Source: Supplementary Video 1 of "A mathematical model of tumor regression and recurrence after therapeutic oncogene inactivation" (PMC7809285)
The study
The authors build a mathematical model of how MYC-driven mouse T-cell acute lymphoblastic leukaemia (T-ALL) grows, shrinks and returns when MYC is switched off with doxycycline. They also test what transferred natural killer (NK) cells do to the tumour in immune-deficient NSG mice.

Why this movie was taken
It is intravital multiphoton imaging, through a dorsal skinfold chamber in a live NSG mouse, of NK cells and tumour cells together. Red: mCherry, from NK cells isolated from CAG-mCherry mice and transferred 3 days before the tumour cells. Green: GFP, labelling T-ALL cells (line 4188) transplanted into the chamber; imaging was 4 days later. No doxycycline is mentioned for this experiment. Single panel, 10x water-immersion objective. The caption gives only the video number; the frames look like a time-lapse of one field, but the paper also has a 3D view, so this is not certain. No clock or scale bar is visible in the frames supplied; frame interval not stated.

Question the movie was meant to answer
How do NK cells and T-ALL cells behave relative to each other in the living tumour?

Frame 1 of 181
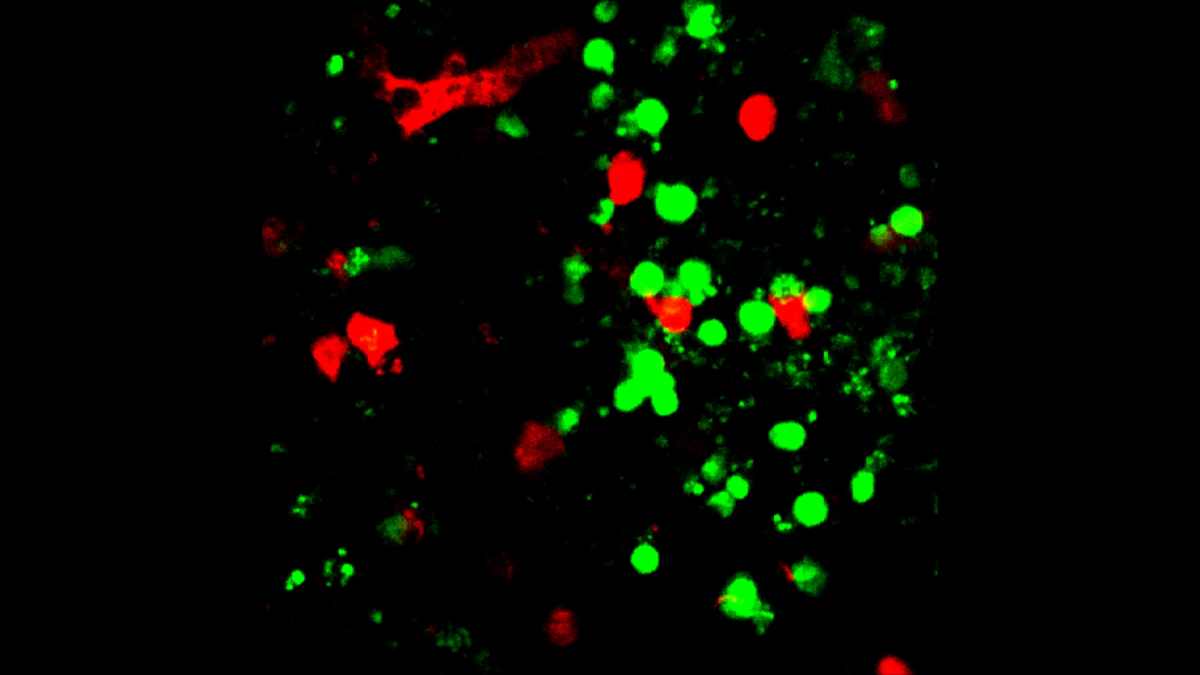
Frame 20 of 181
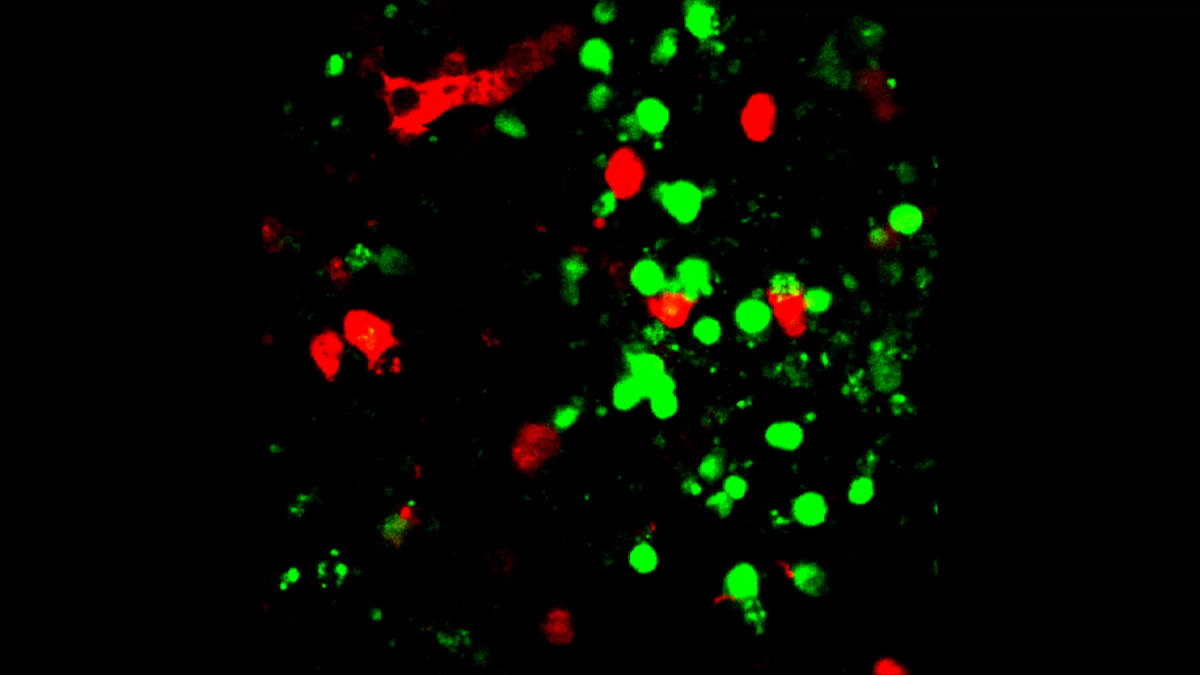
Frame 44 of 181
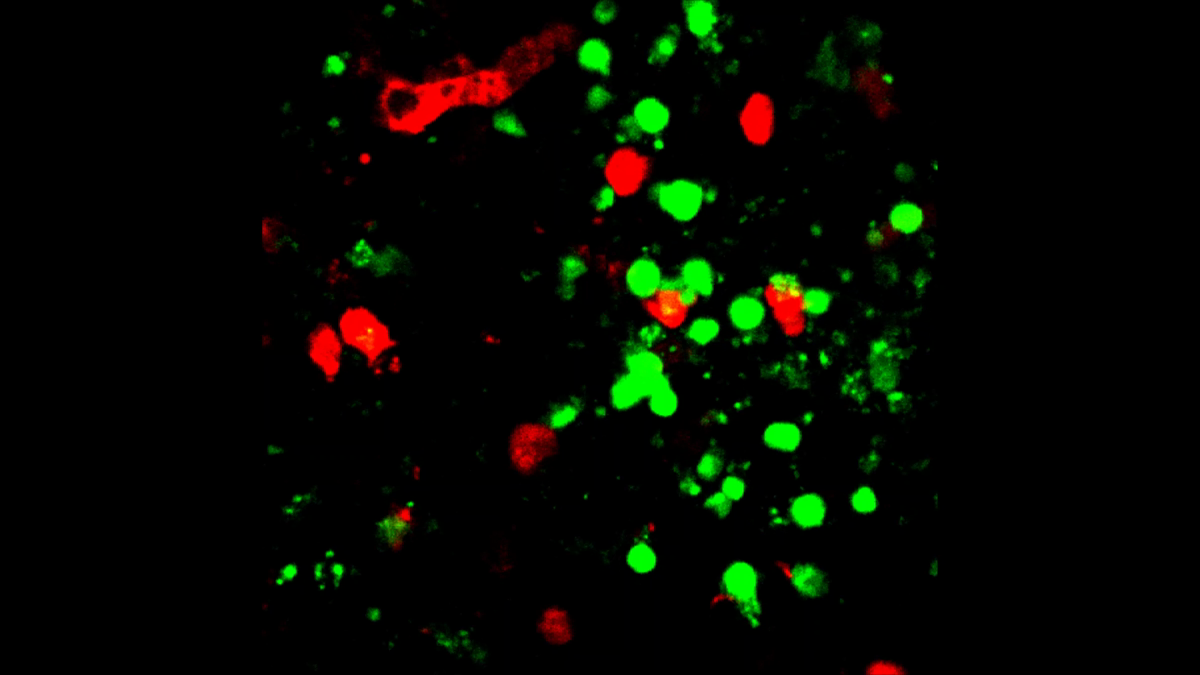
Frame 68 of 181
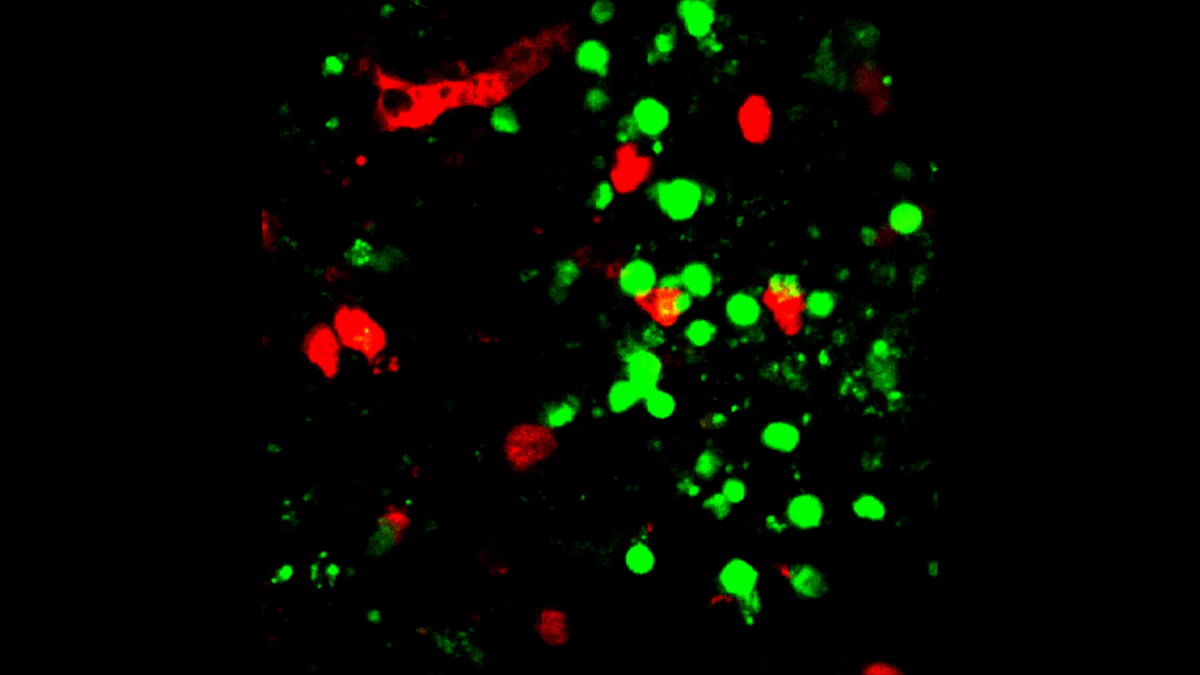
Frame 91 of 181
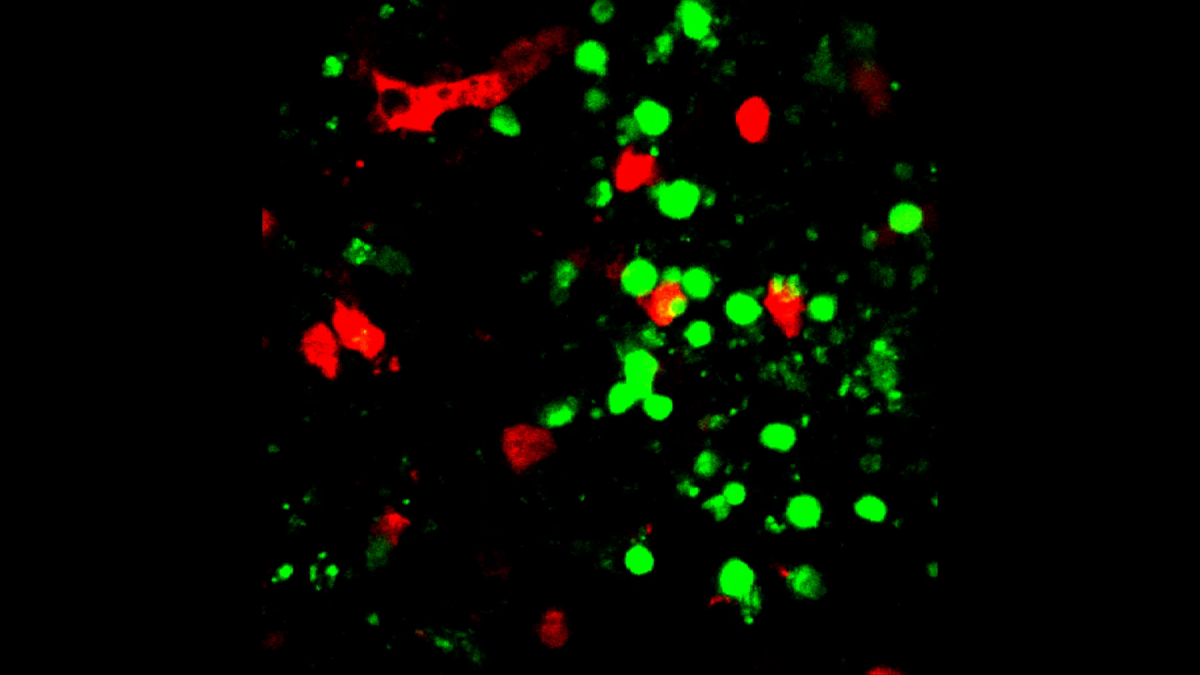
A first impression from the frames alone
A large piece of a surviving T-ALL cell comes loose, is nearly surrounded by an mCherry cell, then is left behind. Seen: a knob on the T-ALL cell narrows (to about 44), becomes a separate body (by 68) and is bordered or covered by mCherry (about 88-145). It stays in place and bright while the mCherry cell squeezes upward, and is more exposed by 170-181. The donor T-ALL cell stays bright. Established: trogocytosis usually takes small membrane pieces, and GFP dims in acid lysosomes. Inference: this may be failed or partial engulfment, or wrapping and release, of a large tumour-cell bleb. That would be a non-lethal outcome of a long contact, intermediate between trogocytosis and phagocytosis. Overlap in depth is not excluded.

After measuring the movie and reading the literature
Tumour-cell lump covered, then uncovered, by immune cell
In a live mouse, one bright rounded lump beside a leukaemia cell parted from it, was almost wholly overlaid by a red-labelled immune cell for a few minutes, and was still bright when that cell crawled off; the movie cannot show whether it was ever swallowed or torn off.

The test that would settle this claim, optical slices through the body, cannot be run on these files. What follows is one event, in one field.

Most of the described sequence is in the pixels. A rounded lobe lies against the upper-right leukaemia cell. Its green connection to that cell falls from saturation to 145 by frame 68 and 30 by frame 104. It first sits in a notch that excludes red; then red spreads over it, from 41 of 185 pixels at frame 68 to 215 of 220 at frame 152, and back to 133 of 207 at frame 176. The rim is never complete, at most 74%. The body does not stay still: it is shifted about 18-20 px sideways while the red cell climbs about 35 px.

Video 2, a later view of the same field, shows the end. The body is free of red (0 pixels of overlap), bright, and touching the donor again; the red cell has gone. The donor remains bright.

Two inferences are not established. First, that the body was a piece of that cell: in Video 2 the same donor looks fused to a neighbour that was fully separate at the end of Video 1, so touching and continuity look alike in this clipped display. Second, that it was wrapped. Three of seven other whole tumour cells gain 40 or more pixels of red overlap, one losing it and regaining it, and these are too big to be swallowed. But this control also counts against me: their cover never exceeds 29%, whereas the body reaches 98-99%. Near-complete cover is 1 of 8 objects, the smallest one. I therefore put sliding over the body, with overlap in depth, at about 55%, partial wrapping and release at 27%, and tearing without uptake at 12%.

Other small pieces had different fates: a cap on the right red cell lost its overlap, and a cap on this red cell's tip was kept through Video 2. Release is thus not general. The red cell's NK identity is the authors' label, not tested here.

The paper shows this group in Fig. 5j as NK cells attacking tumour cells, and its 600 s inset arrow points to the tip piece; the text does not mention engulfment or fragments. The nearest work opened reports non-lethal lymphocyte contacts in vivo and bite-taking by macrophages in vitro. What remains new is one reversible cover of one body, with the mechanism unknown.

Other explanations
1. Partial or failed wrapping of the body, then release: about 27%. For: notch with red on its sides, then 98-99% overlap, sideways carriage, release still bright. Against: rim never above 74%, no z data, saturated GFP cannot report acidification.

2. The mCherry cell tore the body off a living T-ALL cell without taking it in: about 12%. For: the neck is lost during contact and the donor's clipped core falls from 691 to about 515 px. Against: original continuity is unproven, the donor's area recovers to 823 px (green >200) in Video 2, which may include the joined neighbour, and the donor extends a further lobe at u24-u30 on its lower side, not towards the red cell.

3. Full uptake and expulsion: about 3%.

4. Drift, focus or splicing alone: about 3%. Net shift is about 9.5 px and consecutive images correlate at 0.977-0.988.

Identity caveat for all: no NK or macrophage marker was imaged, and the field contains a very large branched, vacuolated mCherry cell unlike a lymphocyte.

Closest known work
Nearest opened: PMC8410835 (passages). Intravital multiphoton imaging with a dorsal skinfold chamber: over 95% of CTL contacts with tumour cells are short and non-lethal, median 15 min. Same: a contact of minutes, target survives. Differs: T cells and melanoma; no loose body covered and uncovered in the passages read.

PMC12716991 (passages): macrophages take bites of about 1 micrometre or engulf whole targets, depending on cortical tension. Same: uptake of pieces of live leukaemia-line cells. Differs: in vitro, opsonised, pieces consumed.

PMC8849286 (passages): intravital NK-tumour contacts in lung, with many tumour cells surviving at later times. Differs: no released fragment in the passages read.

PMC3365896 (passages): NK cells and innate-like lymphocytes carrying macrophage blebs, which the authors favour as arising during preparation. Differs: other donor, not seen live.

PMC5048169 (passages): intravital engulfment of B cells by Kupffer cells after antibody. Differs: whole-cell uptake.

PMC10427869 (abstract only): NK cells keep trogocytosed tumour antigen.

Left as new: only a single example of reversible near-complete cover of a tumour-derived body by a transferred mCherry cell.

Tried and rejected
Shedding control in the three-lobed clump: a line profile gave neck 254 to 0, but connectivity never fell below 195, so rejected. A small GFP body beside the cell at (675,200), at least 49 px from red in Video 1, varied in its line minimum between 190 and 21. This is line-based only, so weak, and not used as evidence.

Overlap control: run on 7 whole T-ALL cells, it came out partly against my reading (at most 29% cover against 98-99% for the body). The earlier statement that a "whole" T-ALL cell was overlapped was wrong: it is 117/406 px.

Other small green pieces: the cap on the right mCherry cell loses its overlap (246 px at u13 to 8 at u28). The cap at the tip of the central mCherry cell is kept through Video 2 (pixels >100 from 230 to 104, peak 222-251). So outcomes differ, and release is not a rule.

GFP dimming as an acid test: not usable (clipped). Green-to-red bleed-through: rejected, as red is 25 at u13 and about 1 in Video 2 at the same green. Red-to-green: rejected, mean green is 0.2-3.9 in two other bright red cells. Drift or splice: rejected. Literature searches cover open titles and abstracts only; no direct match.

